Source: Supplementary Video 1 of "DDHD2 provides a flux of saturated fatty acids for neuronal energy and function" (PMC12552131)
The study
The authors culture neurons from mouse embryos (embryonic day 16), either wild-type (C57BL/6J) or lacking Ddhd2, an enzyme that cleaves triglycerides and phospholipids to release fatty acids. They test what losing the enzyme does to neuronal energy metabolism, mitochondria, membrane trafficking and synapses.

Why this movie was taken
It is the wild-type control of a pair; the companion movie shows Ddhd2 knockout neurons. Live hippocampal neurons, 21–22 days in culture, were incubated with 200 nM MitoTracker Green FM for 15 min before imaging. Green is this dye, which labels mitochondria; there is no other marker, and cell outlines and nuclei are not stained separately. No treatment or stimulation is mentioned for this movie. Single panel. Each frame is a maximum projection of a confocal stack (63× oil objective), one frame every 8 s, about 28 frames, played at 5 frames per second. No clock is printed. Scale bar 10 µm.

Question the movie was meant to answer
How are mitochondria distributed in living wild-type neurons, in the cell bodies and along the processes, and how do they behave over a few minutes?

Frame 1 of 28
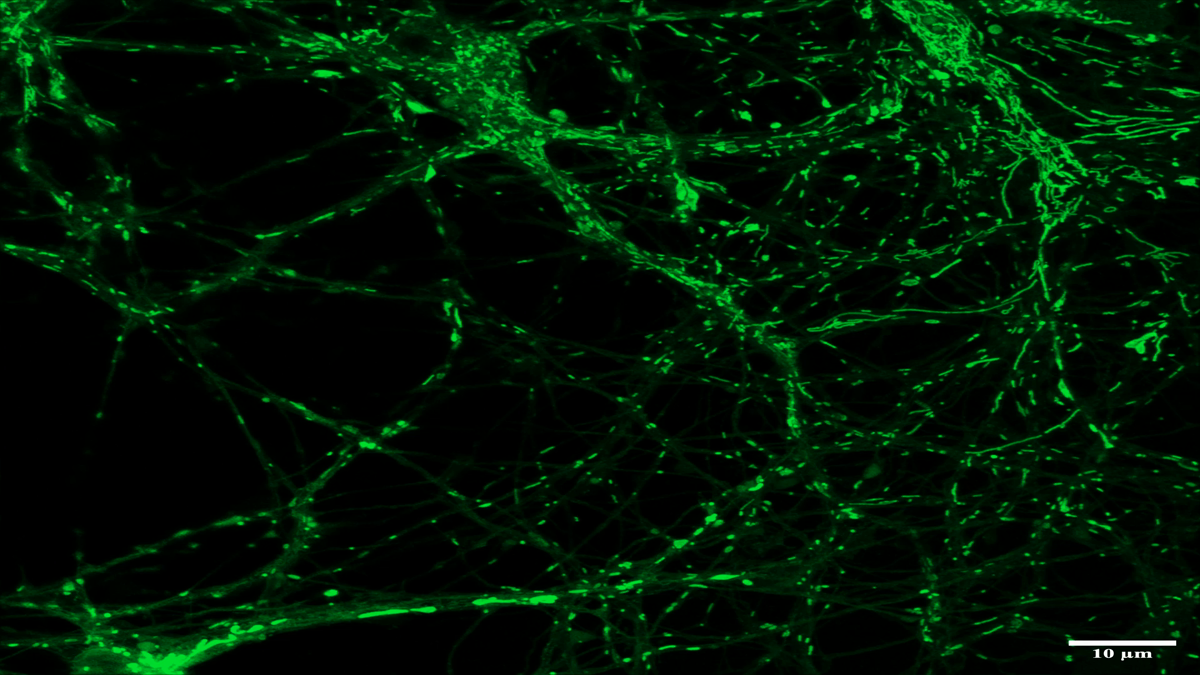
These mature hippocampal neurons have built a dense network in which mitochondria supply ATP and buffer calcium both in the cell bodies and far out along dendrites and axons. In neurons generally, kinesin and dynein carry mitochondria along microtubules, while anchoring holds many in place near sites of demand such as synapses, and fission and fusion set their length. DDHD2 releases fatty acids that mitochondria could use as fuel, so this wild-type culture gives the baseline for asking what losing the enzyme does to mitochondrial distribution and behaviour.

At the start, mitochondria reach throughout the network. They crowd the cell body and continue into its thick, tapering processes, probably dendrites, as closely packed rods aligned with the long axis, as expected if they lie along microtubules. Thin processes, probably axons, instead hold short, separate mitochondria with gaps between them. Much longer filaments fan out from another mitochondria-rich region; these may lie in large dendrites or in an underlying glial cell, since the dye does not identify cell type. A few rounded, brightly labelled bodies could be swollen or clustered mitochondria. MitoTracker Green reports mainly where mitochondria are, not how active they are, and one frame cannot show which are moving.

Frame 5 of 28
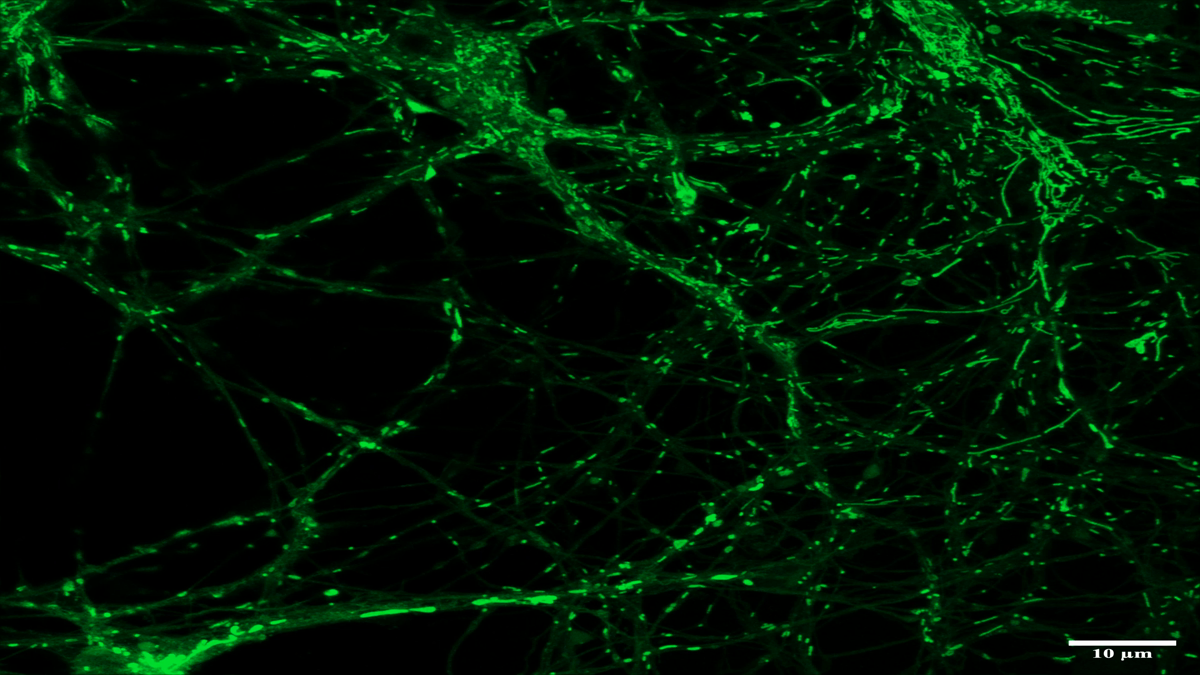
Most mitochondria are being held in place. Over these 32 s, the packed rods along the thick processes and most of the short, isolated mitochondria in the thin ones keep their positions and lengths. In neurons generally, motor-driven mitochondria travel at a few tenths of a micrometre to about 1 µm per second, so a continuous run would have covered roughly 10 µm or more. Anchoring therefore probably dominates here, as is known for mature neurons, where most axonal mitochondria are stationary.

A few are being moved. At 24 s a bright, rounded body enters beside the region of long filaments and covers about 5 µm within one image stack, more than 0.6 µm/s, which fits motor transport. It is probably a rounded mitochondrion or another dye-filled organelle, though drifting debris cannot be excluded. Near the thick process, a small mitochondrion in a faint thin process begins to move away from it, about 2 µm by 32 s. The frame looks compressed along one axis, so lengths are approximate.

In the bright cluster below the crossing process, the lumpy mass becomes more compact and parallel rods show more distinctly above it. Its mitochondria are probably shifting within the process, or the process itself is moving.

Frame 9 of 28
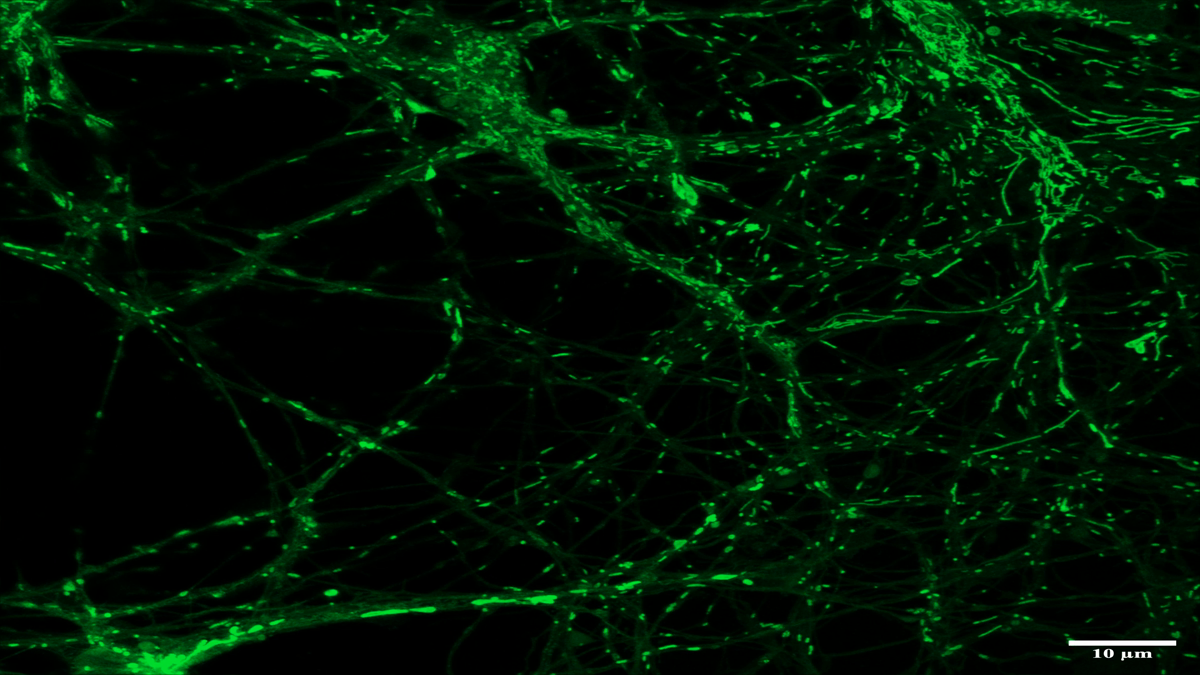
Anchoring still dominates: by 64 s, nearly all mitochondria in the cell body, the thick processes and most thin ones have kept their positions, so most are probably held for longer than a brief pause between runs.

A few travel. In a thin process below the thick one, a rod shifts about 2 µm within one 8 s interval, roughly 0.3 µm/s, stays nearly still for two frames, then goes about 1 µm back. The small mitochondrion in the nearby fainter process moves another 2.5 µm away by 40 s, also about 0.3 µm/s, pauses, and is about halfway back by 64 s. Such stop-and-go reversals would fit kinesin and dynein acting on the same cargo, and excursions this long are harder to explain by sway of the process. The bright rounded body beside the long filaments keeps going, roughly 7 µm more, but slows, as a cargo nearing a stop would.

The bright cluster beneath the crossing process keeps about the same overall length, near 5 µm, while its brightest mitochondria spread along it and its parallel rods separate more clearly from the bulb. Its contents are probably rearranging within a body of roughly constant size.

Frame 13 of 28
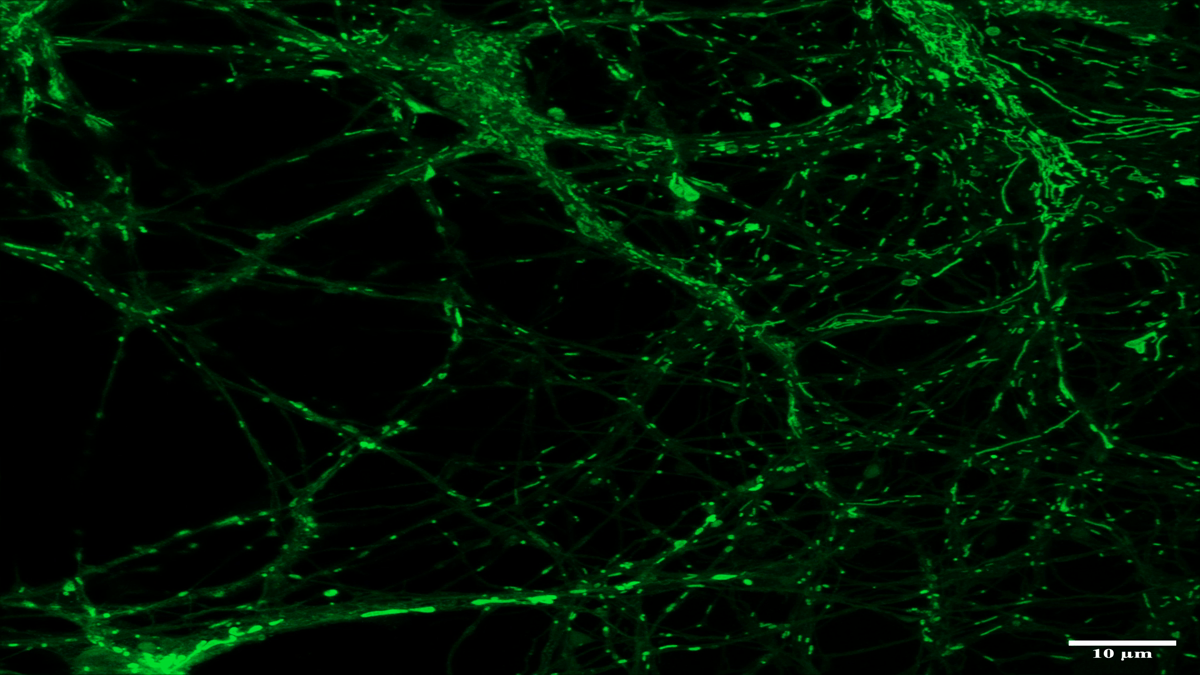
A mitochondrion now leaves the cluster beneath the crossing process. It emerges from the dimmer patch at the cluster's tip by 72 s as a thin rod and moves away along a fine process, about 4.5 µm by 88 s, roughly 0.2 µm/s. Its steady direction and its separation from the cluster fit motor transport along microtubules, probably in a thin neurite that the dye hardly shows. By 96 s it has probably reached a stationary mitochondrion farther along the same path.

The cluster itself broadens from about 2.0 to 2.4 µm and shortens into a rounder bulb, while the patch the rod left becomes dimmer. A flexible swelling that shifts or turns with its mitochondria probably explains the bulb; departure of the rod can explain part of the dimming.

Most mitochondria elsewhere stay anchored, and the long filaments keep their arrangement. The rod in the thin process below the thick one moves about 1 µm farther, mostly within the first 8 s, and is back where it started. The small one in the fainter process also returns almost to its starting place, and the bright rounded body stops by 80 s. Return to the same spot suggests that tethering or a local microtubule track limits how far these mitochondria wander.

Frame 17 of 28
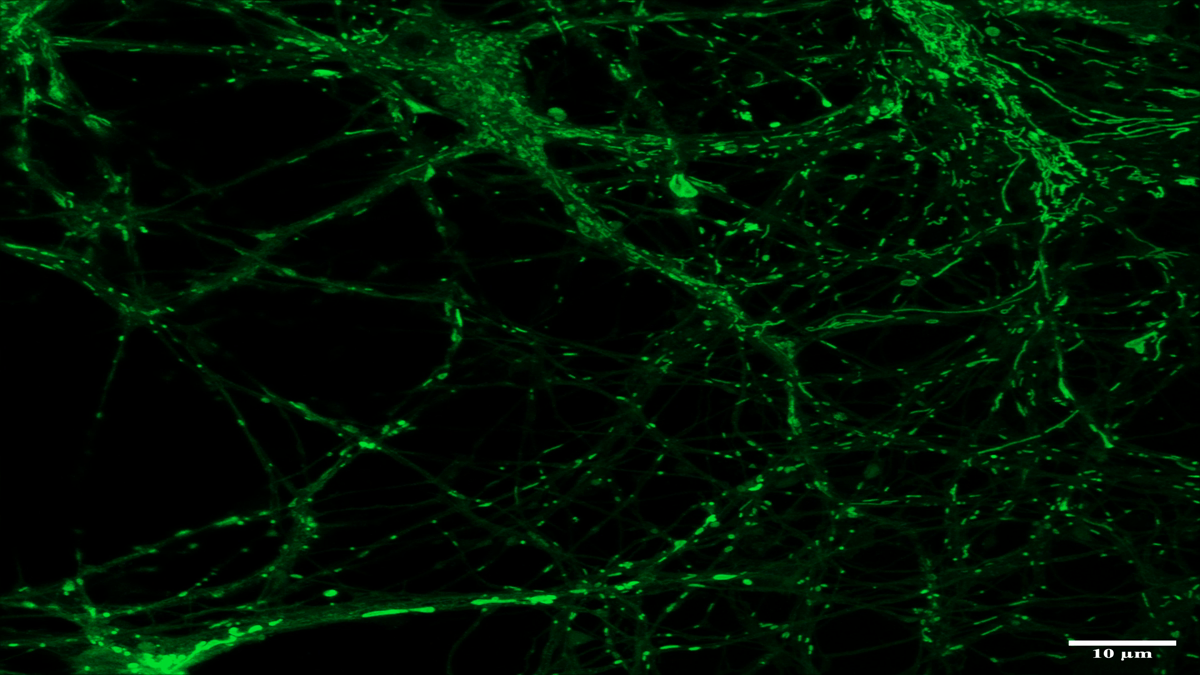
Transport and probable fission now stand out against the anchored majority. In a thin process near the lower, brightly labelled bundle, a small mitochondrion appears at 120 s and runs past stationary neighbours, roughly 5 µm between 120 and 128 s, about 0.65 µm/s. Successive positions within a single stack show as a row of dots, the mark of a cargo moving while it is imaged. This speed fits kinesin- or dynein-driven axonal transport. The rod that left the cluster probably continues as well, about 4 µm from 104 to 128 s, and passes into the process it meets.

Above the crossing process, a curved mitochondrion that ends in a bright bulb probably divides. Its stalk was continuous until now; it thins locally at 120 s, and by 128 s a dim gap separates a short front piece, which shifts away, from the bulbed remainder. Fission best explains this, although a second rod lying end to end and sliding off would look similar.

Beside the thick process, the folded long filaments keep the same bends and a small ring-shaped body stays closed, so probably little net force acts on them. The cluster's bulb becomes rounder and more compact, about 4 µm long, which supports a mobile swelling carrying its mitochondria.

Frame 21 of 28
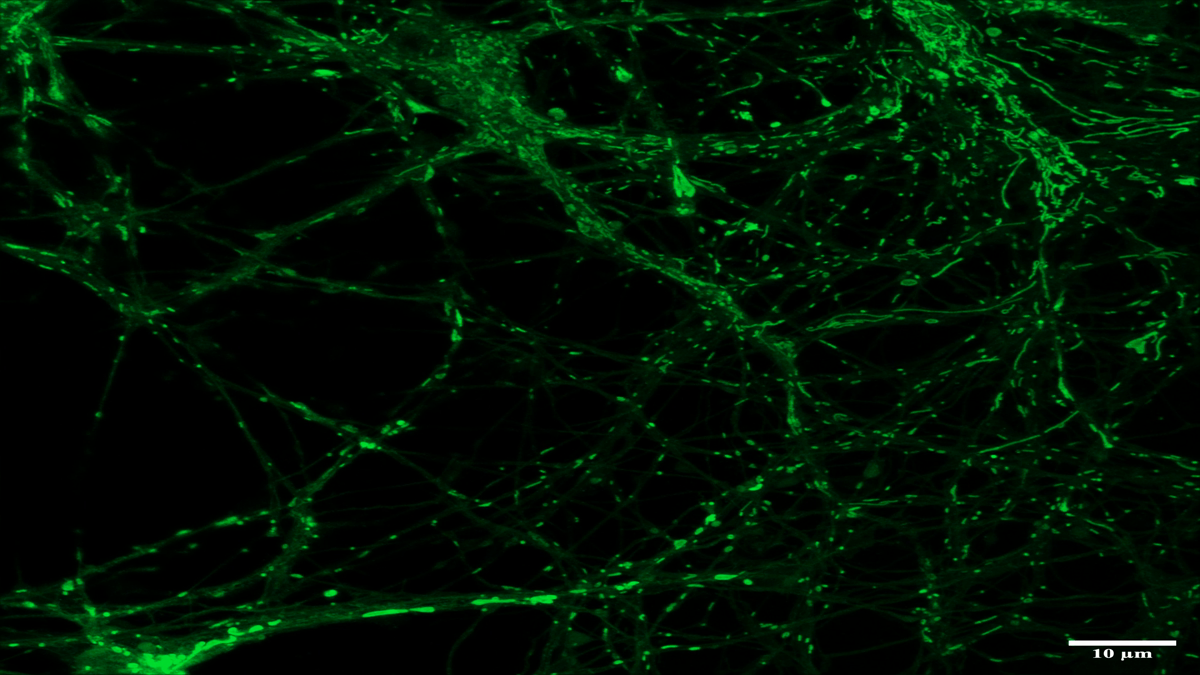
The running mitochondrion in the thin process now shows the pause and capture typical of axonal transport. It stops beside a stationary mitochondrion from 136 to 144 s, starts again, and by 160 s has halted at another labelled spot farther along, about 17 µm from where it was first seen 40 s earlier. In neurons generally, such stops reflect motors being held or released at docking sites, but no anchor is labelled here.

Above the crossing process, a thin rod that lay against the short hooked mitochondrion slides along it. One end withdraws while the other advances about 2.5 µm between 144 and 160 s, so rod and hook now lie end to end and look like one longer curve. Sliding explains this better than elongation, although brief contact or fusion cannot be excluded. Nearby, the front piece of the probably divided mitochondrion moves about 1 µm farther off and the gap stays open, which supports fission.

The cluster beneath the crossing process draws out from its compact bulb into a tapered bundle. Its end nearest the crossing process extends about 1.5 µm from 128 to 160 s while the base stays in place, and a dim gap opens between two bright limbs. At about 0.05 µm/s this is far slower than motor transport, so gradual unfolding within a flexible swelling remains the best guess. Elsewhere most mitochondria stay tethered.

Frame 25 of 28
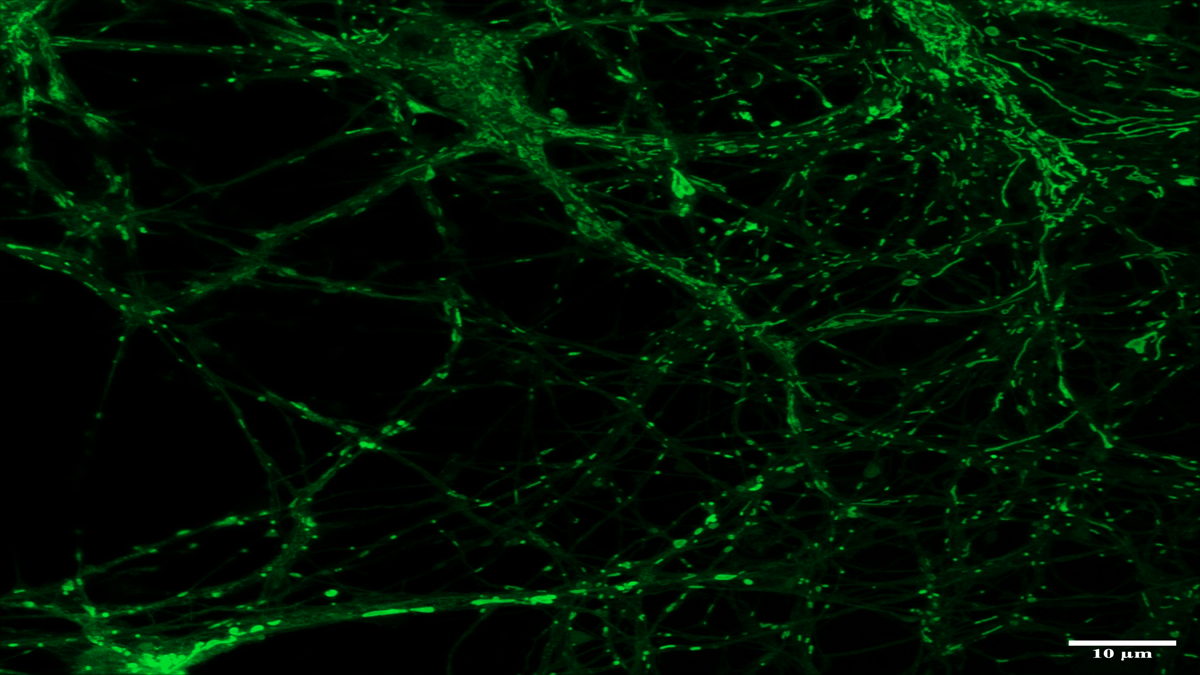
The rod that slid past the hooked mitochondrion now separates from it: at 168 s a clear gap lies between them and the hook keeps its shape, so the long curve seen before was probably two mitochondria briefly aligned, not one that grew or fused. The rod then moves little, as if recaptured. The front piece of the nearby divided mitochondrion creeps farther from its bulbed partner, and by 192 s the gap is about 2 µm with no sign of rejoining, as expected after fission.

Most mitochondria remain tethered through 192 s. The runner that halted in the thin process stays at its new place, which suggests capture and not just a brief pause, and the folded long filaments keep their arrangement. I see no new long run.

The cluster beneath the crossing process shortens slightly and broadens, mostly by 176 s, with a dim gap still separating bright limbs while the patch below persists. Farther along what looks like the same faint process, on the other side of the crossing process, a second bright body changes from a compact, cupped form to a more elongated pair of rods. Two bodies reshaping in one process would fit local swellings that flex or turn with their mitochondria inside, though neither swelling's membrane is labelled.

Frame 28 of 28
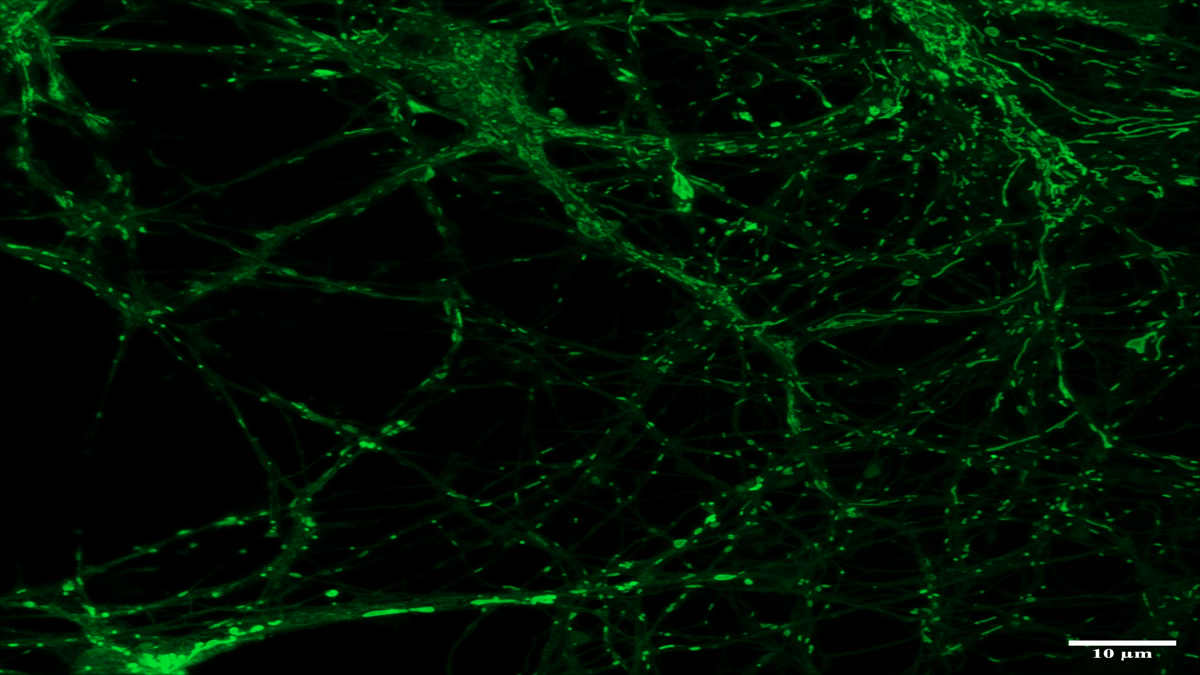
Anchoring holds for most mitochondria to the end. At 216 s the thick processes and folded long filaments keep their arrangement and closed rings persist, while the crowded mitochondria of the cell body have reshuffled more, though they remain within it. Transport continues in places: in the last 8 s a short, bright rod advances about 2.5 µm along a process above the crossing process, about 0.3 µm/s. I see no new fission or fusion, and the two pieces of the divided mitochondrion stay apart.

The cluster beneath the crossing process lengthens again, from about 4.6 to 5.8 µm, because a thin neck of mitochondria now links its bulb clearly to the crossing process. The bulb itself stays compact and the gap between its limbs becomes less distinct. This again fits a flexible swelling that turns or stretches with its mitochondria inside, although a thin mitochondrion being drawn along the neck would look similar.

Over the whole movie, then, this wild-type network keeps a stable mitochondrial distribution in which a small mobile minority runs, pauses, reverses or stops, one mitochondrion probably divides, and one cluster keeps reshaping. Sampling every 8 s may miss fast runs, and position alone does not report fuel use or ATP production.

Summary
In these wild-type neurons, most mitochondria stay where they are already distributed, while a small minority travels. They crowd the cell body, pack as aligned rods along thick, probably dendritic processes, and sit as short, spaced units in thin, probably axonal ones. In neurons generally, kinesin and dynein move mitochondria along microtubules and anchors hold them near sites of demand; neither motors nor anchors are labelled here.

From 0 to 216 s folded filaments and rings keep their shapes, and about two-thirds of detected mitochondria have one within 0.4 µm of their starting place at the end (about 10% expected by chance). Against this, a small mitochondrion in a thin process runs about 17 µm from 120 to 160 s, pauses beside a stationary one, then halts and stays. A rod leaves the cluster beneath the crossing process by 72 s and moves about 4.5 µm by 88 s, probably continuing well beyond. A bright rounded body runs more than 10 µm between 24 and 80 s. Two others make excursions of about 2 and 4 µm and return. One curved mitochondrion probably divides at 128 s, and its pieces stay apart.

The cluster itself rounds up from about 5 to 4 µm long by 128 s, draws out by 160 s, shortens slightly by 176 s and lengthens again by 216 s, probably inside a flexible swelling.

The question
The movie answers the question largely. Distribution is clear from frame 1: mitochondria are dense in cell bodies and thick processes, and short and separated in thin ones. This pattern is stable over 216 s. Behaviour is mostly stationary, with a mobile minority: excursions and returns (frames 3–13), directed runs at roughly 0.2–0.7 µm/s (frames 4–11, 9–12 and 16–21), sliding past a neighbour (frames 19–22), probable fission (frames 16–17) and one repeatedly reshaping cluster.

The size of the mobile fraction is less certain. Sampling every 8 s makes fast, identical-looking mitochondria hard to follow, projections hide depth, lengths are approximate because the frame looks compressed along one axis, and unlabelled outlines leave axons, dendrites and glia unassigned. The dye does not report fuel use or ATP production, and the effect of losing DDHD2 needs a comparison with knockout neurons.

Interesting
1. The cluster beneath the crossing process repeatedly rounds up and draws out, a rod leaves its tip, and a second body in what seems to be the same process also reshapes. These could be motile swellings, possibly a growth cone or a stressed axon. The reshaping is fairly sure, the identity is not. A membrane label with axonal and actin markers, imaged in fast 3D, would test this.

2. Long, folded filaments lie near neurites holding short mitochondria. This could reflect different fission–fusion balance between cell types or compartments; in cortical neurons, fission through MFF keeps axonal mitochondria short (PMC6258764). The length difference is clear, its cause here unknown. Staining afterwards for MAP2, an axonal marker and GFAP would identify the cells; photoactivatable matrix GFP would measure fusion.

3. Ring-shaped mitochondria persist from early frames to the end. They could be curled or swollen, from stress or normal variation; since they barely change, imaging damage during the movie is an unlikely sole cause. I am moderately sure they are real rings. Super-resolution or electron microscopy, plus a membrane-potential dye, would distinguish these.

4. The mitochondrion running in the thin process pauses beside one stationary neighbour but stays at a later spot. Those spots could be presynaptic sites that capture mitochondria. The run and halt are clear, the nature of the stops is a guess. A presynaptic marker imaged together with mitochondria would test it.

